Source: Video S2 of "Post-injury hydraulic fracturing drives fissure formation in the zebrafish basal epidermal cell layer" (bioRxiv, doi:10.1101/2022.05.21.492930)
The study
The authors tear the tailfin of living, anaesthetised zebrafish larvae 3 days post-fertilisation with a glass needle, and study how the two-layered epidermis (outer superficial layer, inner basal layer) responds in the minutes afterwards.

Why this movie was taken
To follow a cell-cell adhesion protein in both layers alongside the basal cell bodies. Genotype: TgBAC(ΔNp63:Gal4); Tg(UAS:mCherry); TgBAC(cdh1:cdh1-sfGFP). Cytoplasmic mCherry marks the volume of basal cells only; E-cadherin-sfGFP is in both layers and was separated by computation. Panels are surface projections from spinning-disk confocal stacks: top left, basal mCherry; top right, basal E-cadherin; bottom left, superficial E-cadherin; bottom right, merge (magenta, cyan, yellow respectively). The clock shows minutes post-wound (mpw), from -0.5 to 29.0, at non-uniform intervals. Scale bar 20 µm. E-cadherin was bleach-corrected by rescaling, so its brightness over time is not a reliable measure of amount. The direction of the wound is not labelled.

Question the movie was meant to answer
After wounding, what happens to the distribution of E-cadherin in each layer, and how does it compare with any change in the basal cells?

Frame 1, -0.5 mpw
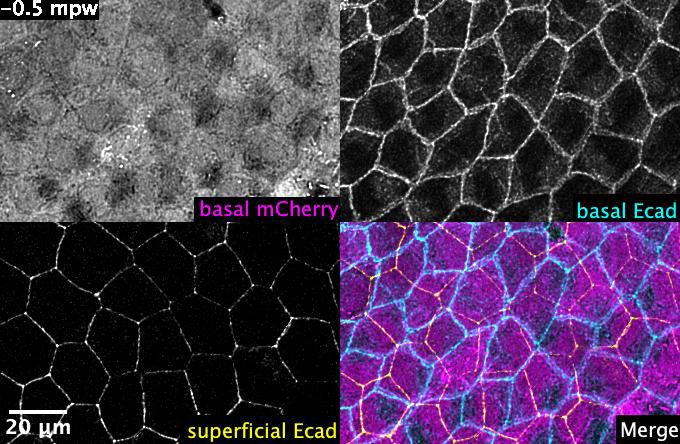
The larval tailfin epidermis is an intact, resting two-layered sheet half a minute before the tear. Its superficial cells face the water and form the outer barrier, sealed by tight junctions. Basal cells sit beneath them on the basement membrane, and other work shows that they crawl toward wounds. Within each layer, E-cadherin joins neighbours and couples through catenins to actin, so the junctions hold the sheet together while still being able to remodel.

Here E-cadherin traces closed polygons in both layers. The superficial cells meet along thin, fairly straight, punctate junctions. The basal contacts look broader, probably because E-cadherin lines tilted or overlapping lateral membranes. The two networks do not coincide: superficial junctions cross over the middle of basal cells, so each layer has its own mechanical lattice. Basal cells are compact, with no consistent elongation, and their mCherry-filled cytoplasm is nearly continuous, with only faint borders, as expected of tightly packed neighbours.

The tear will break the barrier and disturb both tension and the fluid bathing the cells. The test is whether basal cells then move or change shape, and whether E-cadherin keeps its continuous outline in each layer, follows the cell bodies, or redistributes. Position and continuity are the readouts, since bleach correction makes brightness unreliable.

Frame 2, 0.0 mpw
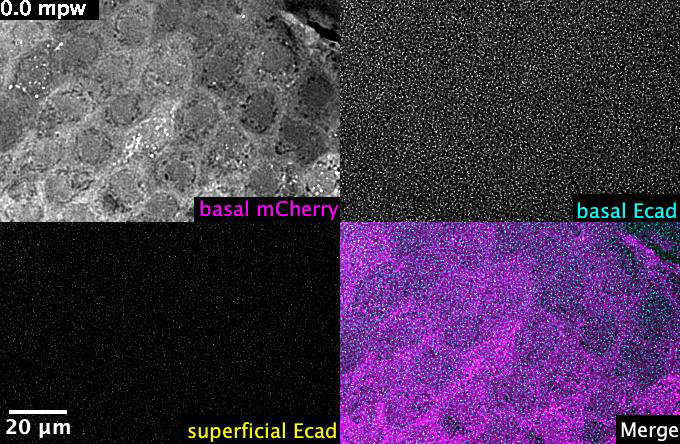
The tear happens at this time point, and the basal layer beside it has been displaced as a sheet: trackable cells lie about 8-10 µm from where they were half a minute earlier, toward the side where a dark gap has opened. mCherry-filled cells nevertheless remain close neighbours, and the speckled cells can still be recognised. So large and nearly uniform a shift across the region that can be followed fits the needle dragging the fin, elastic recoil or the larva settling in a new position better than crawling, although crawling may already contribute. Rounded, dimmer areas, probably nuclei, now stand out from brighter cytoplasm. This may reflect a different optical depth, so it is not yet evidence of a shape change. The dark gap, edged by mCherry at one corner, could be a fold or damaged tissue, but one frame cannot identify it as the wound.

E-cadherin cannot be assessed here: both layers show only uniform noise, most likely because usable GFP signal was not recorded during wounding. Junctions dissolving everywhere at once would be implausible in a sheet that stays coherent. Later frames must show whether the lattices persist.

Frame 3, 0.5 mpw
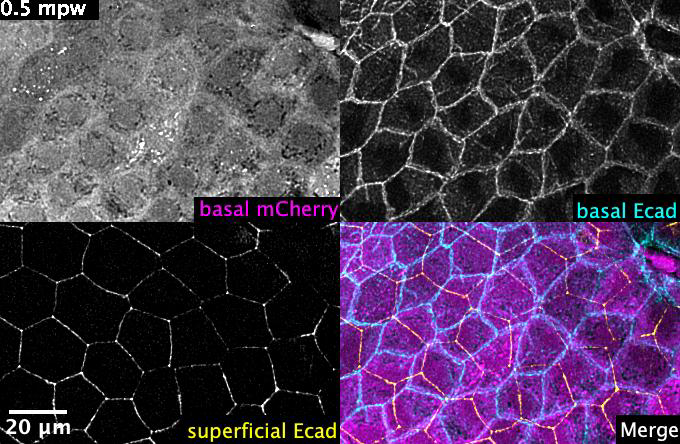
Both layers come through the first half minute after the tear still joined, but displaced and deformed. E-cadherin again outlines closed basal polygons and a separate superficial lattice of thin, punctate junctions, so its absence at 0.0 mpw was a recording gap rather than junction loss. Compared with the resting sheet, the outlines in both layers lie 9-13 µm toward the corner gap. They are also about 7-8% narrower across that direction and 2-3% longer along it. A rigid shift could be repositioning of the larva; the deformation suggests that the tear pulled on the sheet, although a tilted fin could also narrow the projection.

Most of the displacement was already present at 0.0 mpw. Since then the basal cells have moved roughly another 2-3 µm, somewhat more near the gap, with neighbours unchanged. They remain compact polygons with only weakly aligned shapes, so any crawling cannot yet be told from passive pulling. The nuclear areas contrast less with the cytoplasm than at 0.0 mpw, which supports optical depth over a shape change.

The exception is the corner gap, where basal E-cadherin is bunched and tangled around a compact, mCherry-bright body and the superficial outlines are incomplete. This is probably locally crumpled or damaged tissue, although a fold leaving the projected surface could look similar.

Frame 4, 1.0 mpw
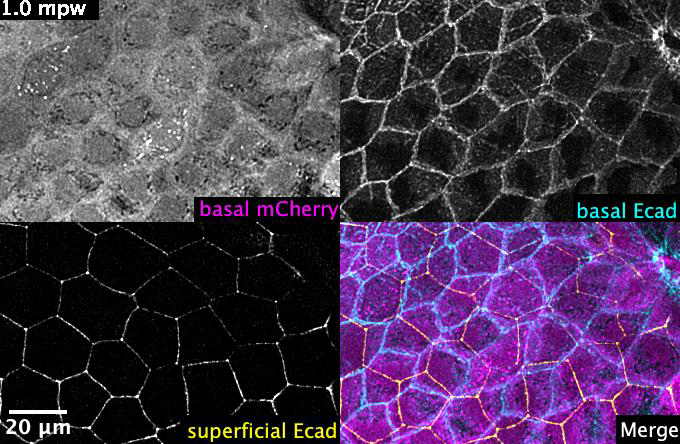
Both layers are now moving together toward the side of the corner gap, and this movement is graded across the sheet. Superficial junctions far from the gap move about 2 µm in half a minute and those closer to it about 4 µm. Basal E-cadherin outlines and the speckled basal cells move the same way. The gradient stretches both layers by about 3% along the movement in this half minute, while they narrow by about 2% across it, which stage drift would not explain. Basal crawling that carries the superficial cells along would fit: in this larval fin, basal cells are known to migrate toward wounds within the first minutes (PMC7721437). Passive recoil would also fit, and one interval cannot separate them.

Adhesions travel with the cells: E-cadherin still outlines polygons in both layers and neighbours stay together. Some basal borders near the gap look fainter and broader, perhaps from tilting membranes or focus. Basal cells show no clear new shared elongation. The tangled E-cadherin has moved outward and the compact mCherry-bright body is no longer distinct, which favours displaced, damaged tissue and makes that corner the probable wound side.

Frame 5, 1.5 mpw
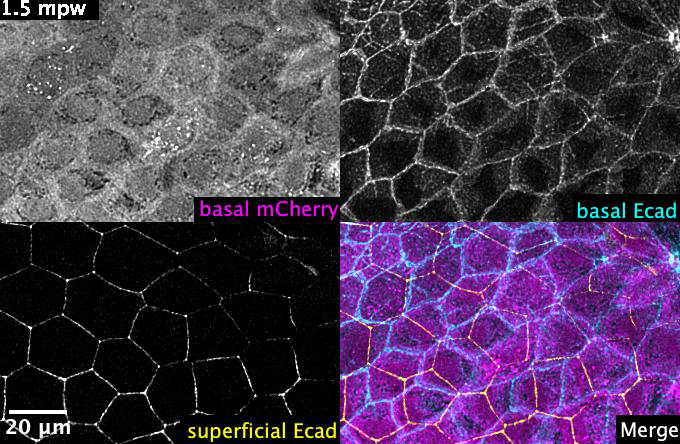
Both layers keep moving toward the probable wound corner. Superficial vertices farthest from it advance about 1.5-2 µm and those nearest about 4-5 µm, as fast as in the previous interval or slightly faster. A simple elastic recoil would normally be slowing by now, so the sustained pace favours active pulling, probably by crawling basal cells, though a slower viscous recoil remains possible. The gradient adds only a few percent of stretch across the field.

Basal E-cadherin outlines, speckled basal cells and superficial junctions shift by similar amounts, so the layers appear coupled, with superficial cells perhaps carried passively. Near the corner, the mCherry-filled tissue forms oblique streaks and thin basal E-cadherin lines converge on the bright tangle, suggesting local tension or folding. Elsewhere basal cells show no clear shared elongation.

E-cadherin still marks closed borders in most cells. The broken superficial outlines near the corner could reflect tissue leaving the projected surface, so they do not establish junction loss.

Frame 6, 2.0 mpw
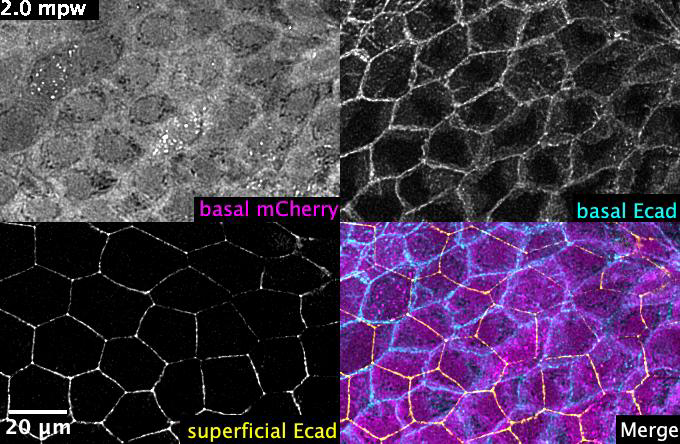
Both layers keep travelling toward the wound side without parting, now at a steady or slightly slower pace. Superficial vertices farthest from the probable wound corner advance about 1.5-2 µm and those nearest about 3.5-4 µm. The sheet therefore stretches another 2-3% along the direction of travel, bringing the total since 0.5 mpw to nearly 10%, and narrows across it. The slight slowing near the wound weakens the earlier argument against passive recoil, although crawling basal cells would still explain movement sustained for over a minute.

The central speckled basal cell shifts about 3 µm, matching the superficial junctions above it, so there is no detectable slip between layers. Basal E-cadherin stays on cell borders and moves with the cell bodies. Most basal outlines are now longer along a common oblique axis leaning toward the wound side. This is a modest elongation, and a stretched sheet would produce it as readily as cells that elongate by crawling.

Near the corner, the tangled E-cadherin has left the field. A superficial cell whose outline was broken is now almost fully bordered, which supports tilting or folding out of the projected surface over junction loss.

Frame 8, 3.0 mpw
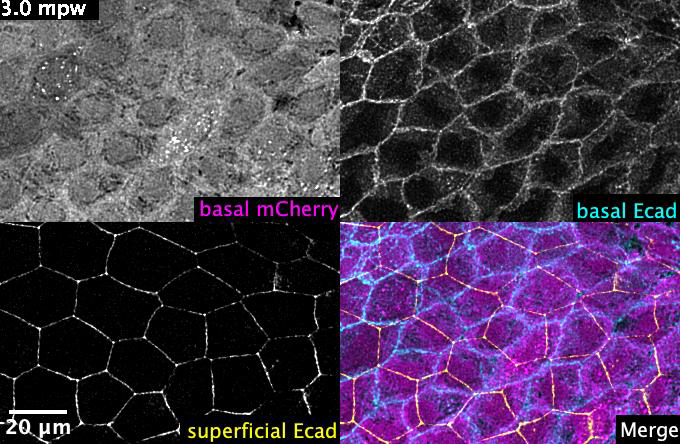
Both layers continue toward the wound side, but the movement is now decelerating. Over this minute, superficial vertices far from the wound advance about 2 µm and those nearest about 4.5-5 µm, some 40% slower than before. Most of the slowing comes in the second half-minute. The sheet still stretches by about 2-3% along its path, so since 0.5 mpw it has lengthened by about 12% and narrowed by some 6%. Fading recoil or weakening traction by crawling basal cells could both explain the slowing.

The elongation of the basal cells is now shared by most of the field: the central speckled cell and its neighbours are longer along an oblique axis leaning toward the wound side, where basal E-cadherin borders also align. In this tissue, basal cells responding to a wound elongate toward it as they migrate (PMC7721437), but sheet stretch alone would give a similar change.

Small mCherry-poor spaces have appeared between basal cells near the wound. A fresh dark opening also forms near the wound corner, darkening from 2.5 mpw, after the original gap had been carried out of the field. Neighbours may be locally separating or thinning, though tilt out of focus is possible. Basal E-cadherin still outlines most cells, fuzzier nearest the wound. Superficial junctions stay thin and connected, with a previously faint one now easier to trace, so adhesions are being carried and stretched rather than lost.

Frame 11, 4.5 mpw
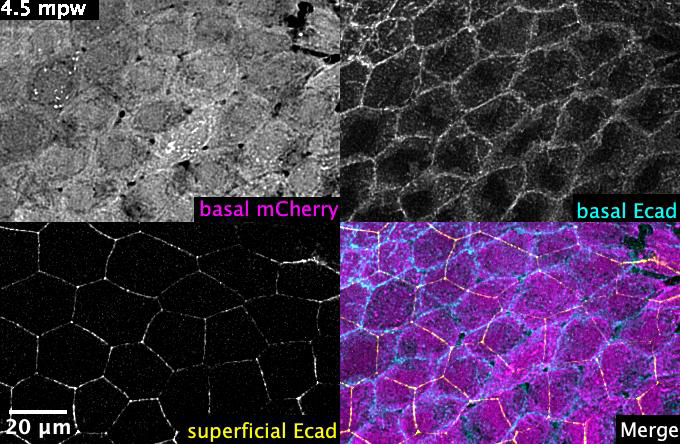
Basal cells are now separating locally: sharp mCherry-free spaces open between neighbours from 3.5 mpw and become more numerous by 4.5 mpw, many at corners where several cells meet. Nearer the wound they widen into crack-like fissures with mCherry-filled cells on both sides. This supports the separation suggested at 3.0 mpw. The fissures are new splits within the basal layer, since the gap seen just after the tear had already moved out of the field.

Advance toward the wound has stopped by about 3.5 mpw. The whole tissue then drifts about 2 µm, mostly sideways to the earlier movement and only slightly back along it. The drift is nearly uniform, so refocusing or fin movement may explain it, and most of the stretch along the earlier path remains. Stretch from crawling or recoil may have strained basal contacts. Alternatively, fresh water entering through the broken barrier may be forcing fluid between the cells. The frames cannot yet separate these.

Basal E-cadherin still outlines most cells and runs beside many spaces, so adhesion is failing locally at most. The superficial lattice crosses above the small spaces without matching gaps. Its dimmer look is not evidence of loss.

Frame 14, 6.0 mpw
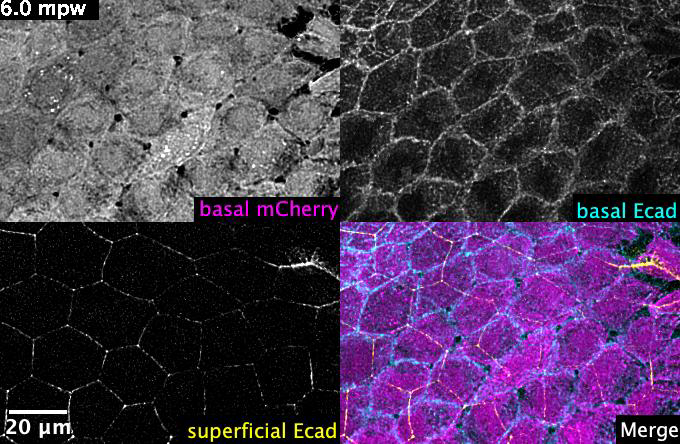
Basal cells stay locally separated while the tissue as a whole is no longer being drawn toward the wound. Superficial vertices and basal cells drift together by about 1.8 µm, obliquely away from the wound side and almost uniformly, so the sheet keeps most of its earlier lengthening and only widens by 1-2%. Yet several mCherry-free spaces persist at corners where cells meet. Some enlarge and round up, and the fissures near the wound widen by roughly 40% in area. Persistence without further advance makes continued stretching a less complete explanation. Trapped fluid or basal contraction and rounding could keep the spaces open, but mCherry cannot show which.

Many basal cells have blunter, rounder bodies where a corner has opened, although their E-cadherin outlines still share the oblique elongation gained earlier and the central speckled cell stays clearly elongated. The cytoplasm is therefore changing shape within a largely unchanged frame of cell borders.

Basal E-cadherin still traces most shared borders and skirts many spaces, indicating incomplete detachment rather than wholesale junction loss. Superficial cells keep a connected lattice across most of the field. Beside the fissure, superficial E-cadherin forms a thick, speckled, fringed line, perhaps a crumpled border or basal signal assigned to the wrong layer. The dimming elsewhere does not demonstrate loss.

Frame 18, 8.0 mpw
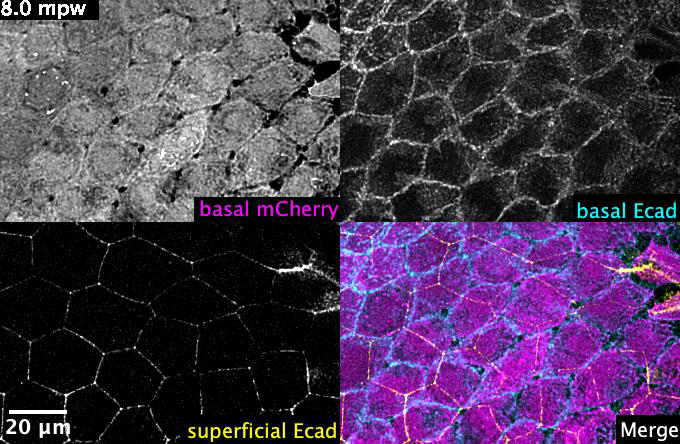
The basal cells are now coming apart along their sides as well as at their corners. Several mCherry-free spaces lengthen into narrow channels between neighbours, mainly toward the wound. One space opens at a multicellular corner at about 7 mpw and persists, while the fissures beside the wound widen further. Superficial vertices creep back only about 1-1.5 µm in two minutes, so fresh stretching is an unlikely driver. Fluid collecting between basal cells, or shrinkage or contraction of their bodies, fits better, and the greater opening near the wound suggests a signal or fluid spreading from there. That remains a guess.

Basal E-cadherin still outlines the polygons, and its broad, punctate bands line many of the channels. Adhesion sites thus probably remain on the separating membranes or bridge them at another depth, while the cytoplasm pulls back.

The superficial lattice stays thin and connected over the opening spaces, so only the basal layer visibly separates. The thick, fringed superficial signal remains confined to the fissure.

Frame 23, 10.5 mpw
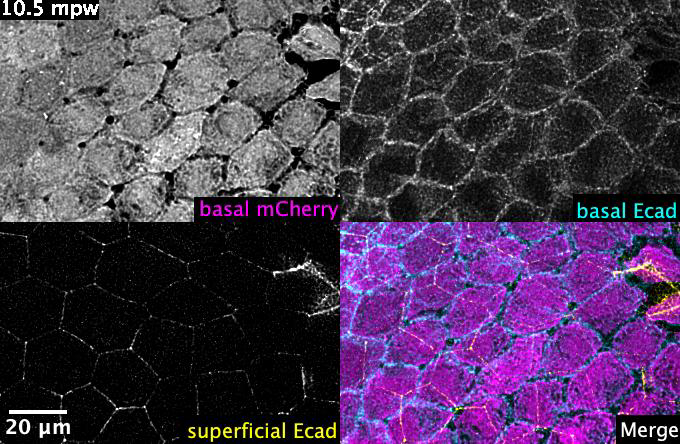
The basal cells are pulling apart over a wider area, so the separation now looks like a spreading tissue response rather than damage confined to the fissure. Steadily over this interval, spaces at cell corners lengthen along shared sides and join up. Several cells near the wound become rounded islands almost ringed by mCherry-free channels, while those farthest away stay packed. The central speckled cell is now edged by spaces, and its outline looks more compact.

Superficial vertices drift back a fairly uniform 1.5 µm, which adds little stretch, so pulling on the sheet is an unlikely driver. Cell bodies may be contracting or losing volume, or fluid may be filling the spaces between them; a projected outline cannot separate these.

Basal E-cadherin still forms a largely continuous, punctate polygon network. It borders the channels and in places lies within them, probably on thin membrane contacts that persist as the cytoplasm withdraws. The thin superficial lattice shows no matching gaps, and its fainter stretches flicker between time points, so they do not indicate junction loss.

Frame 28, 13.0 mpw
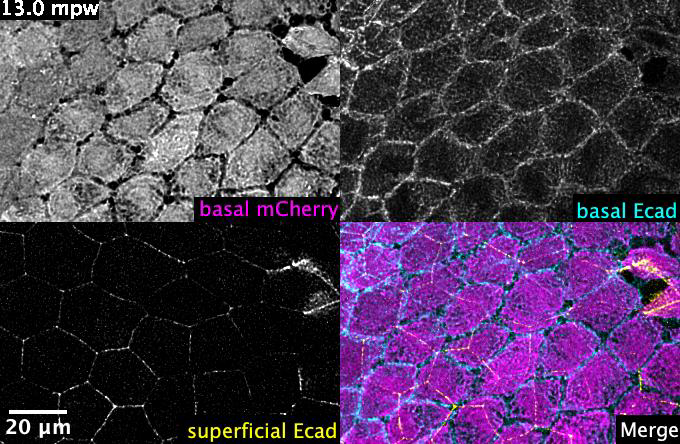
The separation between basal cells keeps spreading away from the wound, by roughly one more cell row, and changes from scattered pockets into a network. Cells that were still packed at 10.5 mpw gain mCherry-free borders. Nearer the wound, the large space at one multicellular corner shrinks while the channels radiating from it become clearer, from about 11.5 mpw. Fluid moving from corners along the sides could produce this, as could withdrawal of cytoplasm from those borders.

Many channels look beaded, with basal E-cadherin puncta beside and within them. Neighbours are therefore probably still pinned at adhesion points, with spaces bulging between them. The fissure narrows while channels multiply elsewhere, which further argues that the separation is not simply tearing spreading from it.

Superficial vertices drift back only 1-2 µm. Their thin lattice stays connected over the separating basal cells, and its clearer appearance at 12.5 mpw fades again by 13.0, so this is flicker rather than E-cadherin recruitment.

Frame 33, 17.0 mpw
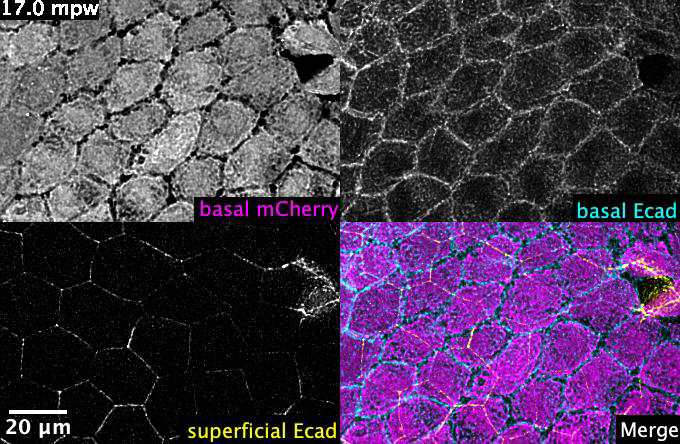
The basal layer now rearranges its separations more than it widens them. Large spaces at cell corners near the wound shrink, and the channels around them break into chains of small, rounded mCherry-free pockets. Separation still creeps into cells farther from the wound, but the most distant neighbours stay largely packed. Superficial vertices move about 1 µm or less in four minutes, so the tissue is nearly stationary and ongoing stretch is an even less likely cause.

Chains of pockets would fit fluid trapped between membranes still pinned by adhesions; in other epithelia, pressurised fluid opens similar cracks at junctions. Partial resealing could also divide the channels. Around 15 mpw, small round pockets appear at one end of the central speckled cell, perhaps membrane folds, vacuoles or fluid pressing into it.

Basal E-cadherin still traces closed polygons along the pocketed borders, and the superficial lattice shows no matching gaps. Speckled signal assigned to superficial E-cadherin extends across the fissure; this could be a superficial cell spanning it or basal signal assigned wrongly.

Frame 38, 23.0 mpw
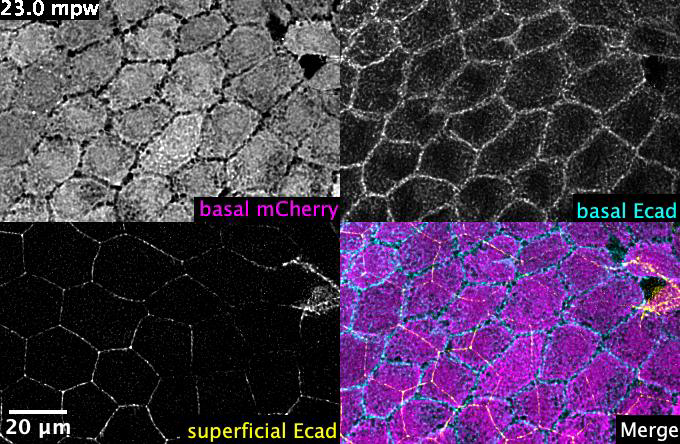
The basal layer is now partly closing its gaps near the wound, while the fine separations among cells farther away persist and at most creep outward slightly. Nearest the wound, the mCherry-free area between cells falls by about a third. Large corner spaces shrink and broad channels become thin chains of small pockets. The fissure narrows too, though a neighbouring space beside it enlarges. Superficial vertices move only about 1 µm or less in six minutes, so relaxation of stretch cannot explain this closure. Basal cells may be recovering volume or spreading again, or fluid may be draining as neighbours re-adhere; the projections cannot separate these.

The round pockets at one end of the central speckled cell dwindle progressively and are almost gone by 23.0 mpw. This reversibility fits trapped fluid or membrane folds better than lasting damage.

Basal E-cadherin looks more evenly continuous along straight, punctate borders, especially from about 20 mpw, so retained adhesion could guide neighbours back together, although clearer focus may contribute. The superficial lattice stays nearly fixed, without matching gaps; its faint stretches still fade and return.

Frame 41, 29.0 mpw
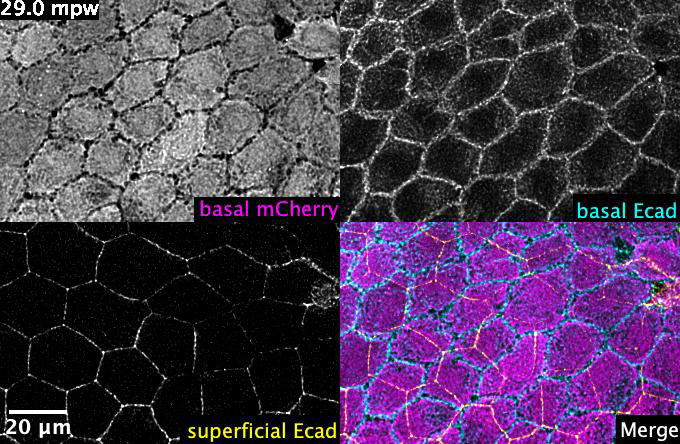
The basal layer ends the movie only partly recovered: the main fissure keeps closing, mostly by 27 mpw, until just a small hole remains, while the space beside it persists. Away from the fissure, the mCherry-free area between cells shrinks by roughly a tenth since 23.0 mpw. This closure is strongest toward the wound and scarcely detectable among the most distant cells, so recovery proceeds in the same order as opening. Most basal cells are still bordered by thin chains of mCherry-free pockets. Neighbouring cells probably re-spread into the fissure, or fluid drains from it, while fluid or withdrawn cytoplasm leaves the finer gaps. The whole tissue shifts about 1.5 µm toward the wound side, too uniformly to imply new stretch.

Basal E-cadherin still traces closed polygons along the pocketed borders, so adhesions probably hold neighbours at many points. Superficial E-cadherin keeps its thin, separate lattice, and the fringed border beside the fissure looks less crumpled.

Over the movie, then, basal cell bodies reorganise strongly, while E-cadherin travels with both layers and largely stays on cell borders. Its amount, and whether fluid drives the gaps, remain unresolved.

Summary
The larval fin epidermis consists of an outer barrier layer over basal cells, with each layer joined by its own E-cadherin lattice. Before wounding, basal cells were tightly packed and the two lattices did not coincide. The tear displaced the sheet by about 8-10 µm within half a minute; GFP was uninformative at 0.0 mpw, but both lattices were present at 0.5. From then until about 3.5 mpw, both layers moved together toward the probable wound side. By 3.0 they had lengthened by about 12% and narrowed by some 6%, and basal cells shared a modest elongation. Basal crawling, known to be rapid in this tissue (PMC7721437), or passive recoil could drive this.

Basal cells changed as the movement ended. Spaces opened between their cytoplasms from 3.5 mpw, became obvious by 4.5, and spread away from the probable wound side into a beaded network by 13.0. The separation levelled off at about 13-18 mpw, then partly closed, first and most near the wound. The fissure mostly closed by 27, but pocketed borders remained at 29.0. Fluid entry, contraction or volume loss could explain the separation. E-cadherin probably kept neighbours attached at many points, while the superficial lattice stayed connected over most of the field.

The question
E-cadherin keeps much the same distribution in both layers: it stays at cell borders and moves with the tissue, without obvious sustained relocation. Basal cells change far more. At -0.5 mpw their cytoplasm is nearly continuous; at 4.5 and 13.0 spaces separate the cell bodies, yet basal E-cadherin still outlines polygons, looking more punctate and diffuse in places. It remains concentrated within the mCherry-free channels and along their edges, and lower in the cell interiors. At 29.0 it forms clear outlines although many spaces remain. The superficial lattice persists without matching gaps and shows no enrichment over the channels, except for ambiguous signal at the fissure.

The movie answers the distribution question fairly clearly, but only in part overall. Bleach correction hides changes in amount, and projections cannot show whether individual contacts detach.

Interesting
1. Separation follows tissue movement and spreads while the sheet hardly stretches (4.5-13.0 mpw), crossing most of the field at very roughly 15-20 µm per minute. The timing is fairly certain, the cause is not shown here. Companion movies from the same study point to fluid plus contraction: external dextran fills similar channels, isotonic medium largely suppresses them, and a myosin II inhibitor reduces and delays them. Basal cells near such wounds are also known to swell within 90 s in hypotonic medium and shrink over about 15 min (PMC7721437), so volume loss could help open the gaps. Test by imaging cell volume, dextran and myosin activity together in one larva.

2. The channels are beaded, with E-cadherin beside and within them. Neighbours may be pinned at adhesions while fluid bulges between them; in other systems, pressurised fluid opens microlumens at adherent cell contacts (PMC10656516). The pattern is clear; pinning is moderately likely. Test with a membrane marker, extracellular dye and electron microscopy, or by weakening E-cadherin.

3. Bright mCherry speckles in the central basal cell are conspicuous through 4.5 mpw and fade gradually into a grainier cytoplasm by 13.0; a second speckled cell farther from the wound fades similarly. The speckles might be vesicles that moved, fused or released their contents, but bleaching, focus or the growing grain of the image could mimic this. The loss is only moderately certain, its meaning very uncertain. Test with a lysosomal marker, full stacks and unwounded controls imaged identically.

